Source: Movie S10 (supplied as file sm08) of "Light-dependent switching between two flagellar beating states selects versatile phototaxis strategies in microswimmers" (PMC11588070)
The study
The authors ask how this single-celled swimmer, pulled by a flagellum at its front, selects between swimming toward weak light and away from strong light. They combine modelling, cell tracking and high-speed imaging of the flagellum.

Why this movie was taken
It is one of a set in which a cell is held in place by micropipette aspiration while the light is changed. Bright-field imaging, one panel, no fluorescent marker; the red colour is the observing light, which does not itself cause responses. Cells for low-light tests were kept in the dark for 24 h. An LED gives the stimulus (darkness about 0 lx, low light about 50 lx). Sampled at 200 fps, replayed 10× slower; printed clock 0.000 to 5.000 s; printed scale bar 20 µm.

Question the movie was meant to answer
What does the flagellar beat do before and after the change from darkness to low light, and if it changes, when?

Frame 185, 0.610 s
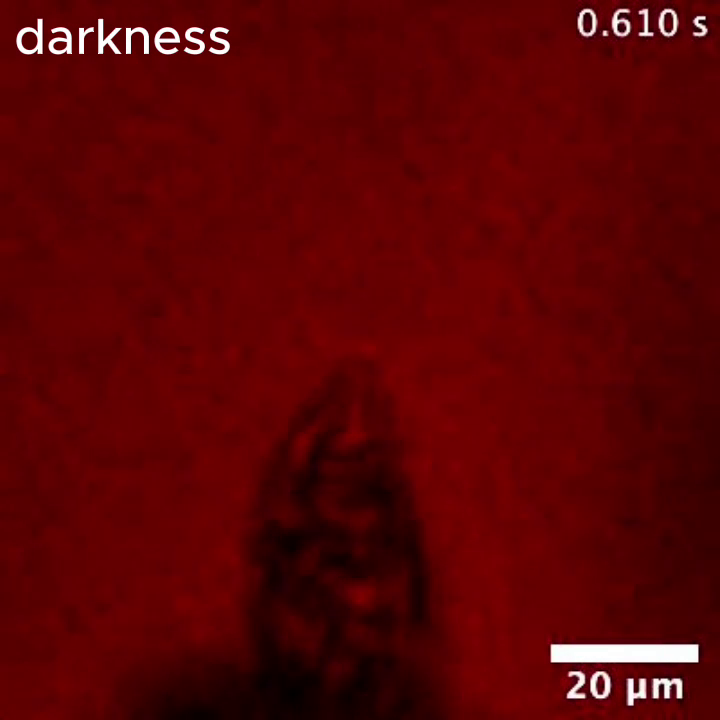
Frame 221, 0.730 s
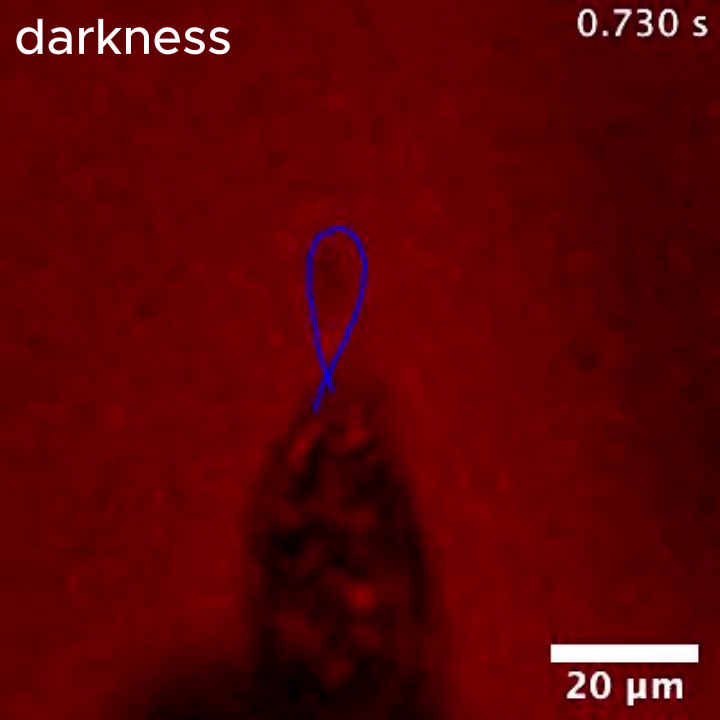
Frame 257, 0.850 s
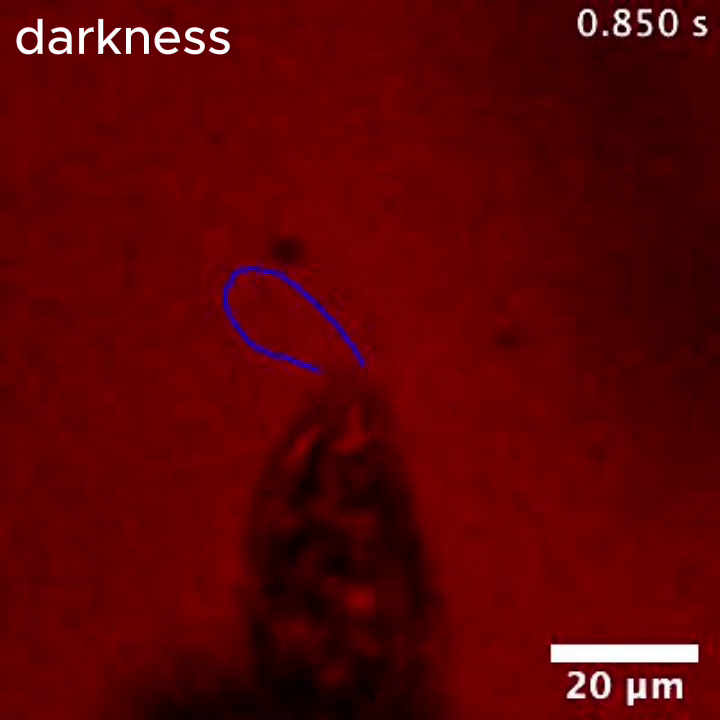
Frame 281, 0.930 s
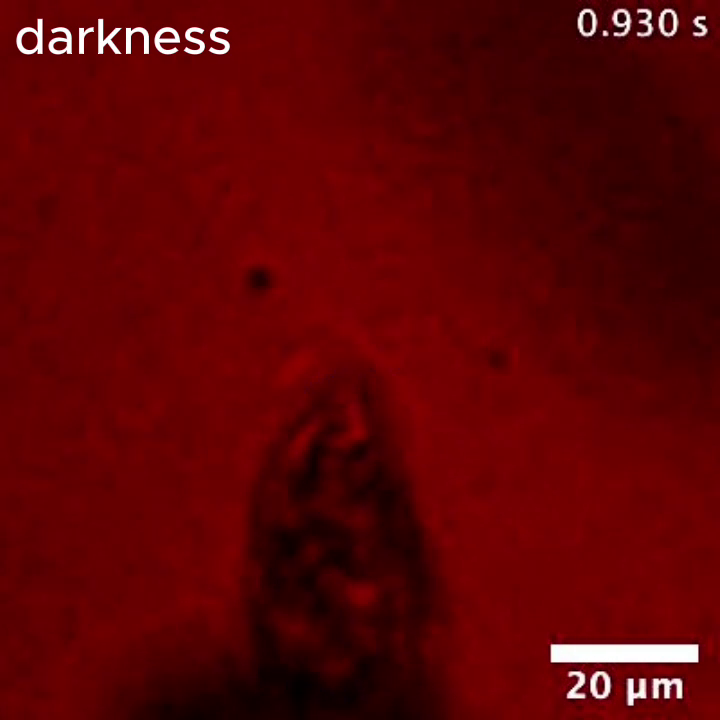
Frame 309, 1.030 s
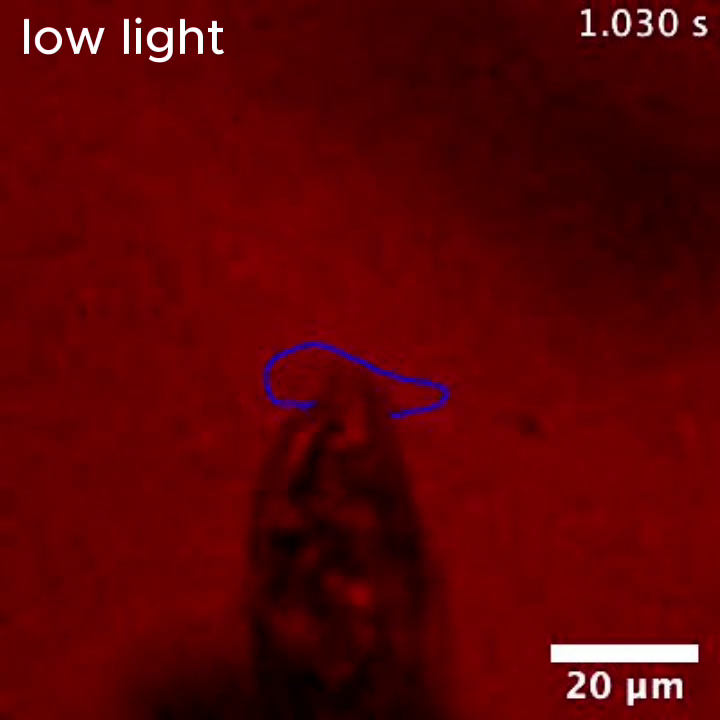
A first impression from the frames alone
The beat changes from a forward loop to a low, two-sided form before the low-light label. Seen: the traces point straight ahead at 0.690-0.780 s, tilt about 45° at 0.850 s, and lie across the tip with a curled end by the opposite flank from 0.890 s. The label changes only at 1.000 s, and the new form holds in every trace to 1.560 s. Established: a light-driven beat change needs time for photoactivated cyclases to make cAMP and for cAMP to act on the axoneme. Inference: either the lamp came on earlier than labelled, or this dark-adapted cell switched spontaneously or for a non-light reason. If spontaneous, the two beat forms are states the cell can enter by itself, and light may only bias the choice.

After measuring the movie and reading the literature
Euglena's flagellum switches beat before the lights-on label
In one held Euglena cell, once, the traced flagellum went from its turning beat to its swimming beat about 0.1-0.2 seconds before the "low light" label; the paper already plots what looks like this same event and shows repeated random switching in darkness.

What is missing comes first. There is no lamp record, no second dark-to-low-light movie and no constant-dark film of this cell. The cause of the switch is therefore inferred from one event in one cell.

Euglena pulls itself with one front flagellum that has two beat forms: a swimming beat lying low across the tip, and a turning beat held ahead of the cell. The first reader saw the forward form give way to the low form before the printed switch to low light.

The traces confirm this. At 0.69-0.78 s, 4 of 4 point straight ahead; one at 0.85 s is tilted; from 0.89 s, 31 of 31 reach both sides, and the low form is reached by about 0.95-0.98 s. The label changes at 1.000 s. These are the authors' hand traces, nine of them before the label. The raw flagellum is too faint for an independent test, and I could not read the beat before 0.69 s.

The paper appears to plot this event. Fig. 6C-iii has a bump in beat angle peaking near 4.75 s and back at baseline by about 4.95 s, with light shaded from 5.0 s. Aligned at the light step, the times agree to about 0.1 s and the drop is similar (about 70° and 75°), although absolute angles differ by about 30°. That it is the same cell is my inference. The plot shows swimming before about 4.3 s, so this was a brief visit to the turning beat. The paper also plots one cell switching many times in darkness (Fig. S11a) and calls this stochastic. The idea that cells enter both states without a light change at that moment is already theirs. In Fig. S11a this follows an earlier light-off, and the light history of the present cell is unknown.

Could the lamp have come on early? It is invisible here, and the LED-off movie shows no step either, so its absence means nothing. In both lamp-visible movies the label is late, by 0.125 s and 0.07 s. But the switch there comes 0.35-0.48 s after the brightness starts to change, so a light-driven switch here would need the lamp on at roughly 0.4-0.6 s. Those two movies use a different lamp and brighter light, and figure alignment is loose by about 0.27 s, so this rival stays at about 0.2. The argument from slow cAMP is weak: changes are measured within 100-200 ms.

No clear switch precedes the label in the other movies (0 of 3, all other transitions). Best account: a chance return from turning to swimming, about 0.75. The event is apparently plotted and its kind explained in the source. What is left is a caution: labels in this set are not lamp records.

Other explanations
(a) Lamp on earlier than labelled, so the return to swimming is light-driven: about 0.2. For: the label lags the visible lamp change in 2 of 2 lamp-visible movies (0.125 and 0.07 s); figure alignment is loose by about 0.27 s (assumes sm11 is the plotted cell); the paper's model has light favouring the swimming beat at low intensity; cAMP can change within 100-200 ms (PMC13024336). Against: the lead needed, using delays from those 2 movies, is larger than either lead; the paper reports a 24 s mean delay (minimum 0.24 s, n = 15) and near-zero switching within 5 s for dark to low light, though that counts swim-to-turn changes and does not directly test turn-to-swim. 
(b) Mechanical or other non-light trigger (suction, a drifting out-of-focus shadow, debris near the tip at 0.74-0.95 s): about 0.04. For: shadow and debris are visible. Against: no contact seen; debris passes at other times too. Not testable from one event. 
(c) Tracing artefact, both forms in each beat: about 0.01. Against: 31 of 31 traces from 0.89 s are two-sided, 4 of 4 at 0.69-0.78 s are forward, and an apparently matching bump is plotted (same tracing, so not independent). Raw frames are too faint to test it.

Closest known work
Nearest: PMC11588070 (source, opened). Same two beats, stochastic switching in darkness (Fig. S11a), and apparently the same event plotted (Fig. 6C-iii). Left as new: only the note that the excursion ends before the label, and that labels lag the visible lamp change in 2 of 2 movies.
PMC13024336 (opened, passages): cAMP in Euglena changes within 100-200 ms of a light change; bears on the timing argument; no flagellar waveforms in the passages read.
PMC8075587 (found, not opened): mechanics of the 'spinning lasso' beat.
PMC5325543 (found, not opened): step-up responses of free cells to strong blue light.
Tsang et al. 2018 Nature Physics, cited by the source, not found in the search, not read.

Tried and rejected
Looked for the lamp in green and blue background of the main movie: nothing, but sm09 shows none at LED-off either, so uninformative. Temporal-SD maps of untraced frames: noise-limited, no working positive control, not used (first attempt, a check, ran out of memory). My first blue mask picked up background in bright-field movies and label or scale-bar pixels in some sm09 frames; discarded; a stricter mask was used for sm10 and sm11, and sm09 timing was read from images. Plot-to-movie matching is by eye, because figure files were not in the sandbox. Needed but impossible here: a lamp record, constant-dark films of many cells, repeats of dark to low light.

